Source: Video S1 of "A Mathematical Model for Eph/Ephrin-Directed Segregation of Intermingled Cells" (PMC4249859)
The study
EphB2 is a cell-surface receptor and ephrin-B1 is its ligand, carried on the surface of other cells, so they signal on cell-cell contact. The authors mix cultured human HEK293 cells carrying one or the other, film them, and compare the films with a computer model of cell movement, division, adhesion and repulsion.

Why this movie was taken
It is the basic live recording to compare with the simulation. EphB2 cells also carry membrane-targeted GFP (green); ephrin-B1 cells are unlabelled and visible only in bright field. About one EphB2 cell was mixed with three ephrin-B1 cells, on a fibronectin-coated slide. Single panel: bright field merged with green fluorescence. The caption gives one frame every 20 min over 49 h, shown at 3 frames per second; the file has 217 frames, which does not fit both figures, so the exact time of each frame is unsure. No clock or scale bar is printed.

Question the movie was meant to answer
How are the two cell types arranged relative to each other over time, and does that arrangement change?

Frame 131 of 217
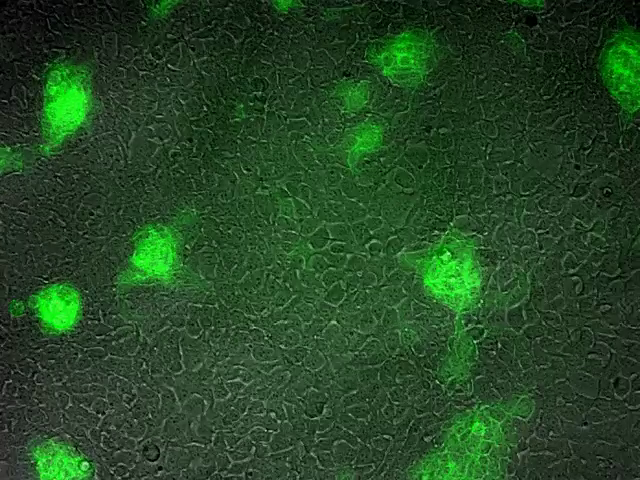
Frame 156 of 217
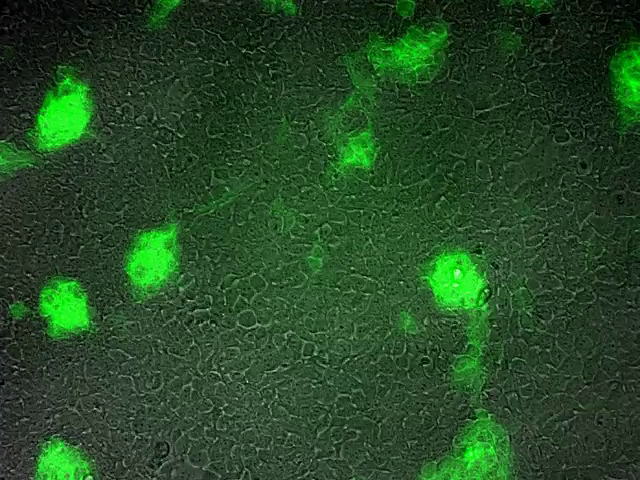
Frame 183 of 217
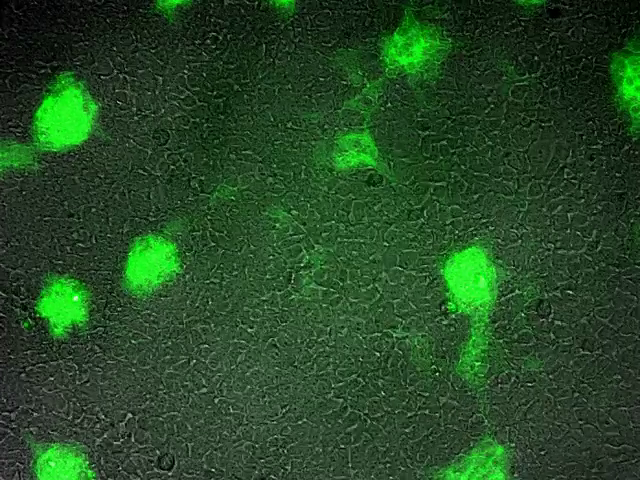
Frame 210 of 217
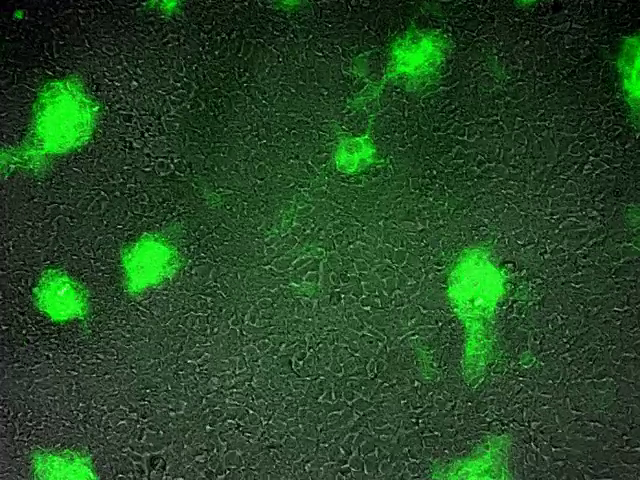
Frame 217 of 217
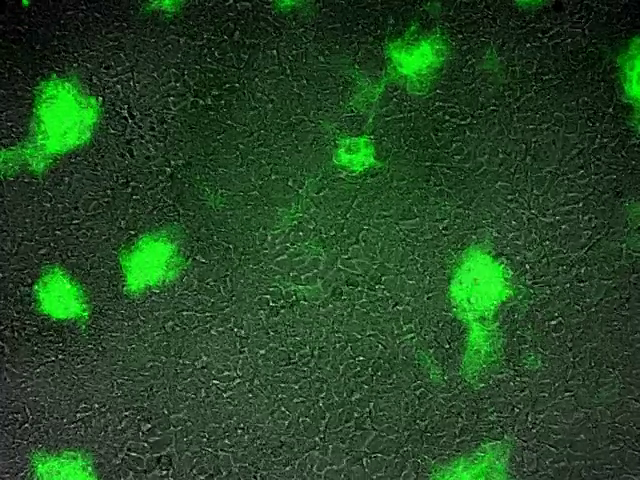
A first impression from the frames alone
Bright compact and dim spread EphB2 domains stay joined for many hours without becoming one mass. Seen: the strand keeps contact with the central ball from about frame 131 to the end but remains dimmer and flatter. The bright patch on the crowded side likewise keeps a dim, spread EphB2 neighbour from about frame 124 onward, with the contact narrowing and widening. If all EphB2 cells shared one cohesion and one border tension, touching groups should round up together, as earlier groups did (frames 62-83). Inference: EphB2 cells may differ in EphB2 level, cadherin or contractility, giving a second level of sorting inside the EphB2 population. Alternatively the dim domains may be held flat by substrate adhesion or pulled from beyond the field.

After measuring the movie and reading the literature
Bright and dim EphB2 groups stay joined
In one crowded culture, two bright clumps of EphB2 cells each stay joined to a dimmer group for more than a day without becoming one mass; slow fusion in a crowded sheet or inherited differences between cells could both explain it, and the film cannot decide.

EphB2 cells in this co-culture gather into green islands among unlabelled ephrin-B1 cells, and most islands then contract into bright piles. The first reader noticed two piles that stay attached to dimmer, flatter green groups, and suggested sorting among the EphB2 cells themselves.

The cause cannot be tested here: there is no measure of EphB2, cadherin, contractility or nuclei, and no second experimental film. What can be seen is the contact. Both named pairs (2 of 2) hold: the central strand in every frame from 131 to 217, the left pair in 98-100% of frames from 124. The strand is two to three times dimmer than the ball core, a lower limit late on because the ball saturates; glare is small. Matching Figure 1A to the frames gives about 29 hours of contact.

The arrangement drifts. The neck is 14-20 pixels wide until about frame 190, then 24-30, and the strand shortens. Its GFP rises 2.2- to 2.5-fold, against 1.7- to 1.8-fold for two other groups. My earlier threefold figure was inflated by the nearing ball. The far part stops gaining late, so absorption is not shown.

Slow fusion in a crowding sheet is my leading reading, at about 45%. Motion in the whole field falls about fivefold, and motion inside the strand falls with that of its neighbours, from 2.0 to 1.1 pixels per frame. One pair at upper left with 2.8-fold contrast fused in about 16 frames, and one uniform simulated domain stayed unrounded for about 11 hours, so equal cells need not round up promptly. Two results count against it. The pair that fused moved only about 1.3 times faster than the strand at frames 131-150, and another early pair touched and then separated.

Inherited differences remain possible, at about 30%. The strand's precursor was dim at frames 81-99, before the stable join, and the middle of a third chain stays faint. Yet early brightness predicts later brightness weakly over eight domains, and GFP does not report EphB2. A pull from outside the group is also open; a thread to the lower sheet appears around frames 156-183.

The paper shows the strand in Figure 1A without comment and blames late incomplete sorting on density and, for single cells, on variable Eph/ephrin levels. PMC5550979 already shows piling, bridged aggregates and sorting by signalling strength with engineered lines. What is left is a small case within one line. Nuclear tracking and per-cell staining would decide.

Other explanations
1. Inherited per-cell difference in GFP, EphB2, adhesion or contractility (about 30%). FOR: in 1 of 1 strand traced back, the precursor was already dim at frames 81-99 (25-35, against 56-110 for the ball's precursor and 67-75 for a nearby sheet); the middle of the upper chain also stays faint between two brightening knots. AGAINST: 1 bright/dim pair fused; early brightness predicts later brightness weakly over 8 domains (Spearman 0.61, p 0.11; 0.41, p 0.36 without the strand); the strand brightens; GFP is not a measure of EphB2. UNTESTED: EphB2 level, adhesion.
2. Held flat by substrate, or pulled from beyond the group (about 20%). FOR: a thin thread runs from strand to lower sheet around frames 156-183; the left neighbour crosses the field edge. AGAINST: the strand persists after the thread is no longer seen. UNTESTED: force or substrate adhesion.
3. Display or glare (under 5%). Saturation makes the ball look uniform, but the halo is 2-7 units and the published GFP panel shows the strand.

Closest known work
Nearest: PMC5550979 (opened, passages), HEK293 EphB2/ephrinB1 cultures. EphB2 clusters compact and pile up; kinase-inactive EphB2 clusters stay interconnected and do not compact; mixed, EphB2 cells take the centre and kinase-inactive cells the interface. N-cadherin knockdown in ephrinB1 cells leaves EphB2 aggregates joined by narrow bridges. Same: sorting by signalling strength inside an EphB2 population, and bridged aggregates. Different: engineered lines or knockdown, and core and rim rather than ball and strand. What is left as new: long-lived bright/dim contact within one EphB2/GFP line, in 2 pairs of one film, cause unknown.
PMC4249859 (source, opened): same field, names crowding and expression variability, does not follow joined pairs.
PMC7387529 (opened, passages): spheroid fusion departs from the liquid-drop model; other cells, free spheroids.
Search results only: PMC6546932, PMC8633894, PMC3196507.

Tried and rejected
Ball/strand splitting by opening failed when the neck widened; replaced by an inscribed-circle split and boxes. The first fixed strand box (x3.0) was contaminated by the nearing ball and is replaced by the far and moving boxes (x2.5, x2.2). The claim that the early pair fused while cells moved 3-4 times faster is withdrawn after local measurement. Cell number from GFP was not possible because the ball saturates. Cell exchange across the neck was not testable: no nuclear marker. Lag-3 motion correlations (about 0.3) were near chance (0.24-0.27) and not used. The early-brightness test was underpowered (n=8).

